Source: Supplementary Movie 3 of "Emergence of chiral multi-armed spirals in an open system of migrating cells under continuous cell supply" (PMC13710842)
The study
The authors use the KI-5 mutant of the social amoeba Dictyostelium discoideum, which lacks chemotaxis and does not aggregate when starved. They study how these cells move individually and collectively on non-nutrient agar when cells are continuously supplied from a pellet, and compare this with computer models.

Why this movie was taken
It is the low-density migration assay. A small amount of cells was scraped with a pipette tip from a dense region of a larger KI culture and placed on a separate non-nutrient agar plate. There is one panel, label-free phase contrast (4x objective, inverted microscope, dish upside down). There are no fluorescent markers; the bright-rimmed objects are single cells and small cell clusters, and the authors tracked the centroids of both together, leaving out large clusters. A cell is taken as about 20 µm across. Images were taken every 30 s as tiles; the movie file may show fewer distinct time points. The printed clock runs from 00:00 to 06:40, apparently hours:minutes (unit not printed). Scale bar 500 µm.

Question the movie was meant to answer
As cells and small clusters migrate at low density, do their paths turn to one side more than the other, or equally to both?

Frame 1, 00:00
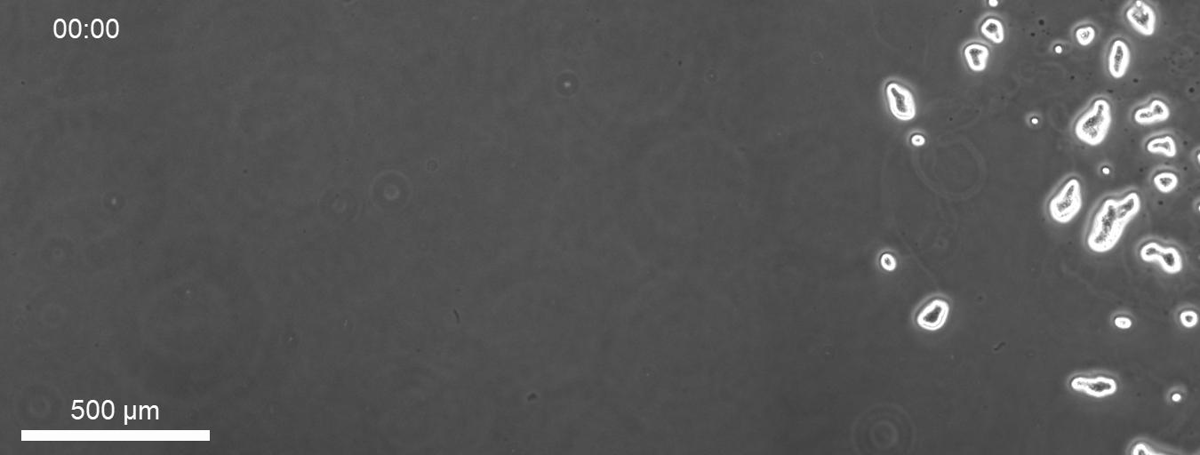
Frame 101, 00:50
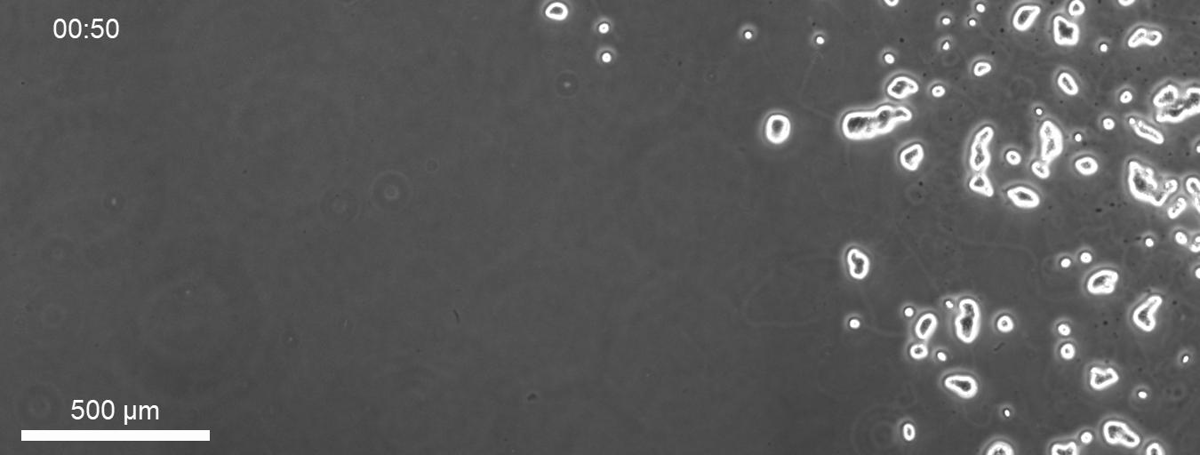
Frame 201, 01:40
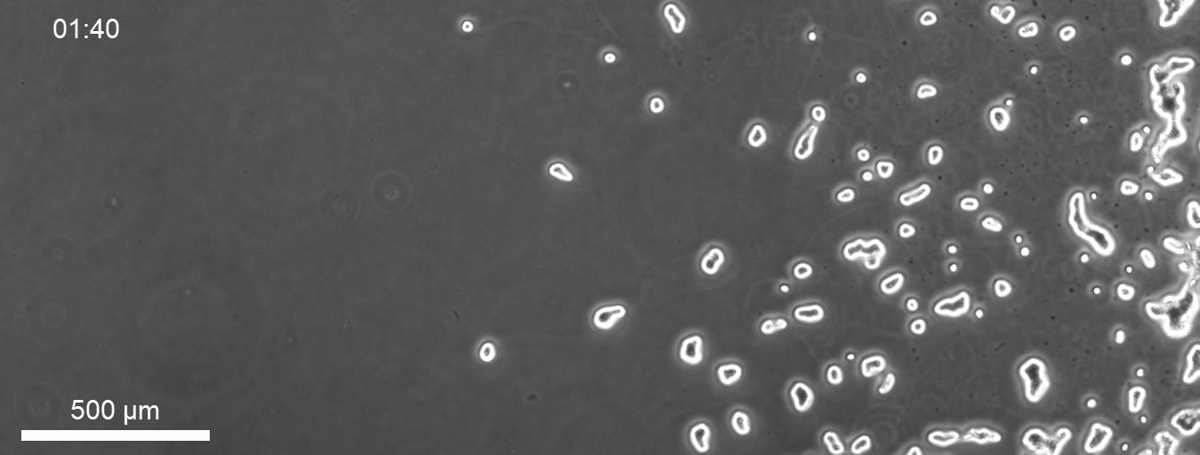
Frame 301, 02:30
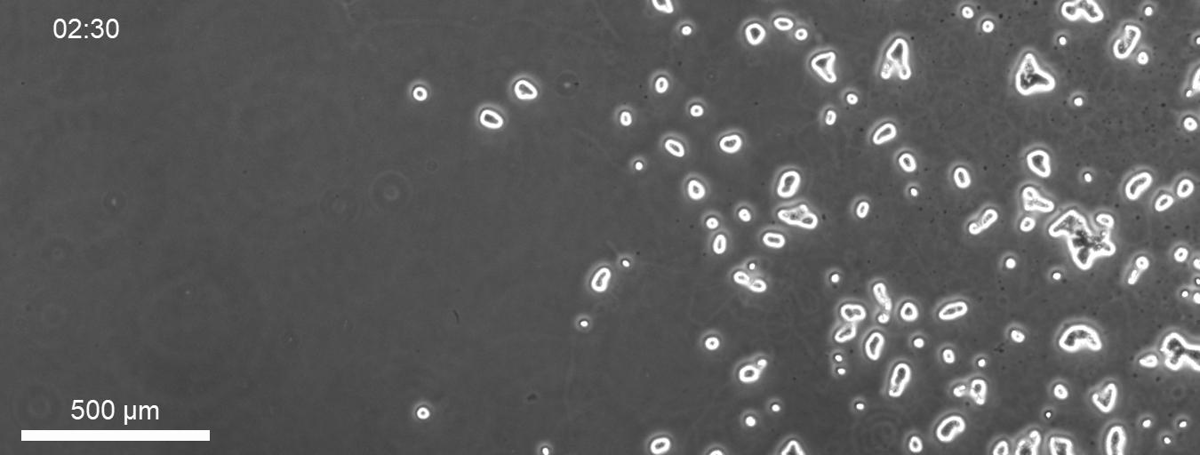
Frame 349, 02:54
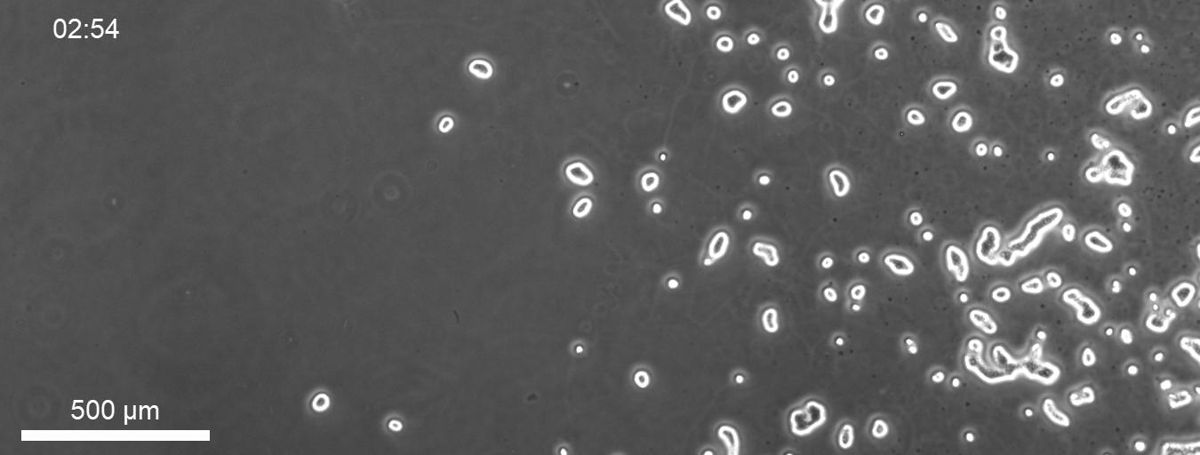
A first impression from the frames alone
Isolated paths turn left and right nearly equally, although the companion dense culture rotates one way. The tracking in my summary gave 348 bodies turning right and 365 left, with a mean of 0.6°/min left (95% range 1.6 left to 0.5 right). The dense KI culture is reported to show spiral arms rotating in one sense. If both hold, collective handedness need not be inherited from an obvious single-cell bias. It could arise from contacts, from alignment at high density, or from amplification of a bias too weak to see here. The near-symmetry is measured; the link to the dense state is inference.

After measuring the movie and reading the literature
Sparse amoebae turn left and right nearly equally
In this one movie 995 tracked amoeba bodies turned right and 1039 left, a near balance that does not show single cells lack the slight clockwise bias which the paper measures with more data and calls the seed of its one-way spiral.

Tests that could not be run come first: turning after contacts, the true viewing side, and the original 30 s sampling. Any link from these bodies to dense rotation is therefore inference.

The observation holds. Cells and small clusters in this one movie turn left and right almost equally: 995 tracks right, 1039 left, mean 0.86 deg/min left, 95% range 2.12 left to 0.35 right. In free runs the split is 1033 to 1064, mean 0.50 left, range 1.26 left to 0.30 right. An added rotation of 1.6 deg/min is recovered as 1.4 in free runs. One dense culture rotates clockwise on screen in 15 of 15 radius-by-time windows once arms have formed.

The interpretation is only partly supported. The authors report -3.23, -2.81 and -1.60 deg/min in three of three experiments, called clockwise, inside a broad two-sided distribution, and conclude that alignment amplifies this weak bias. Such a bias is a few percent of the spread here, so near-equal counts do not show that it is absent. Whether contacts create handedness was not tested directly; free turning shows no trend with neighbour distance.

One feature explains why the movie is uninformative. Bodies below 800 square micrometres spend about 30% of tracked time in tight orbits, near 18 um radius and 95 deg/min. Of 221 strong episodes 110 were clockwise and 111 counter-clockwise. About half of confined episodes keep nearly one sense, but 24% change sense between halves. Movie 2 has coils at 10 s, yet its nine strict cases split 7 counter-clockwise to 2 clockwise, so equal hands are not replicated. The cause of orbiting is untested. Because successive steps are linked, an independent-step interval of +-1.6 becomes -4.2 to +3.1 when whole tracks are resampled; the paper's intervals may likewise be too narrow, by inference.

Evidence against a clean reading remains. The main means and several uncorrected subsets lean counter-clockwise on screen, and free runs exclude a clockwise bias of 1.6. Longer lags and paper-like filters do not exclude it. Coordinate convention, mirrored display, chance or filtering could each explain this; I claim no sign error.

Verdict: a true near-balance, expected from the paper's own data. Amplification of a weak bias is already its conclusion; absence of bias in single bodies is not shown. The main figures could be read only as captions and text.

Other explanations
(1) Handedness made by contacts or alignment, none in single bodies. Untested directly: minutes after a contact were not measured. For: zero is inside every main CI. Against: 3 of 3 significant experiments in the paper; free turning is not clockwise at short neighbour distance, a weak test. About 0.15.
(2) Sign or display mismatch: the paper's negative angle is counter-clockwise in y-down coordinates, or Movie 3 is mirrored relative to Movie 1. For: both sets of means are negative in unflipped coordinates; free runs exclude +1.6. Against: no main mean differs from zero; longer lags and paper-like filters do not exclude +1.6; free runs omit circling; orientation cannot be checked. About 0.15, compatible with the best explanation.
(3) The paper's intervals are too narrow because steps are not independent: my clustered CI is about 2.3 times the independent-step CI. Inferred for their data, which I did not have; three same-sign means argue against pure chance.
(4) Tracking hides a bias: unlikely in free runs, where injected rotation is recovered at about 87%.
(5) Circling is 60 s aliasing: unlikely, as it would need about 83 rather than 32 um/min, and Movie 2 shows coils at 10 s.

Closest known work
Nearest: PMC13710842 (opened; the source). Same assay and movie, broad two-sided turning with a small mean, amplification by alignment. Differs: reports significant bias over three larger data sets; this movie alone, at 60 s, shows none.
PMC5736583 (opened, passages): wild-type Dictyostelium, about 0.8 deg/min clockwise; contacts raise variance so bias becomes non-significant. Differs: wild type, no collective rotation.
PMC7213982 (opened, passages): KI cells outside bands are persistent random walkers with no preferred direction. Differs: turning handedness not measured in the passages read.
PMC9563996 (opened, passages): mode switching in a Ras mutant; no persistent two-handed orbiting in the passages read.
PMC9922260 (search abstract only): single-cell versus collective chirality on micropatterns.
Left as new: only the description of circling episodes of either hand, and that they widen the uncertainty; literature search for it was short (two searches on circling trajectories, one on fan-shaped cells).

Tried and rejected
A stricter tracker gave the same null: 651 tracks, 312/339, -1.10 [-2.84,+0.66].
Leftward subsets, all reported: strict tracker, bodies below 300 um2 -6.82 [-13.8,-0.17], first third -7.32 [-15.25,-0.04], left field edge -9.59 [-22.8,+0.55] with mean time-block CI [-18.1,-3.2]; second tracker, 400-800 um2 -11.7 [-23.3,-1.0], neighbour distance above 100 um -7.1 [-16.8,+0.9], first third -6.1 [-13.2,+1.7]; free 400-800 um2 -2.79 [-5.47,-0.04], 126/165. They are a few of many uncorrected subsets and mostly shrink when circling is removed; not claimed, but they speak against perfect symmetry and against clockwise. No subset was significantly clockwise.
Circling by size: 38 CW/29 CCW (172-400 um2), 40/53 (400-800). Near neighbours' circling sense: 9 same, 10 opposite. Dropping the strongest turners reveals no bias. Movie 2 confined steps lean counter-clockwise, -20.9 [-51.6,+5.3]. The full 30 s version could not be opened.

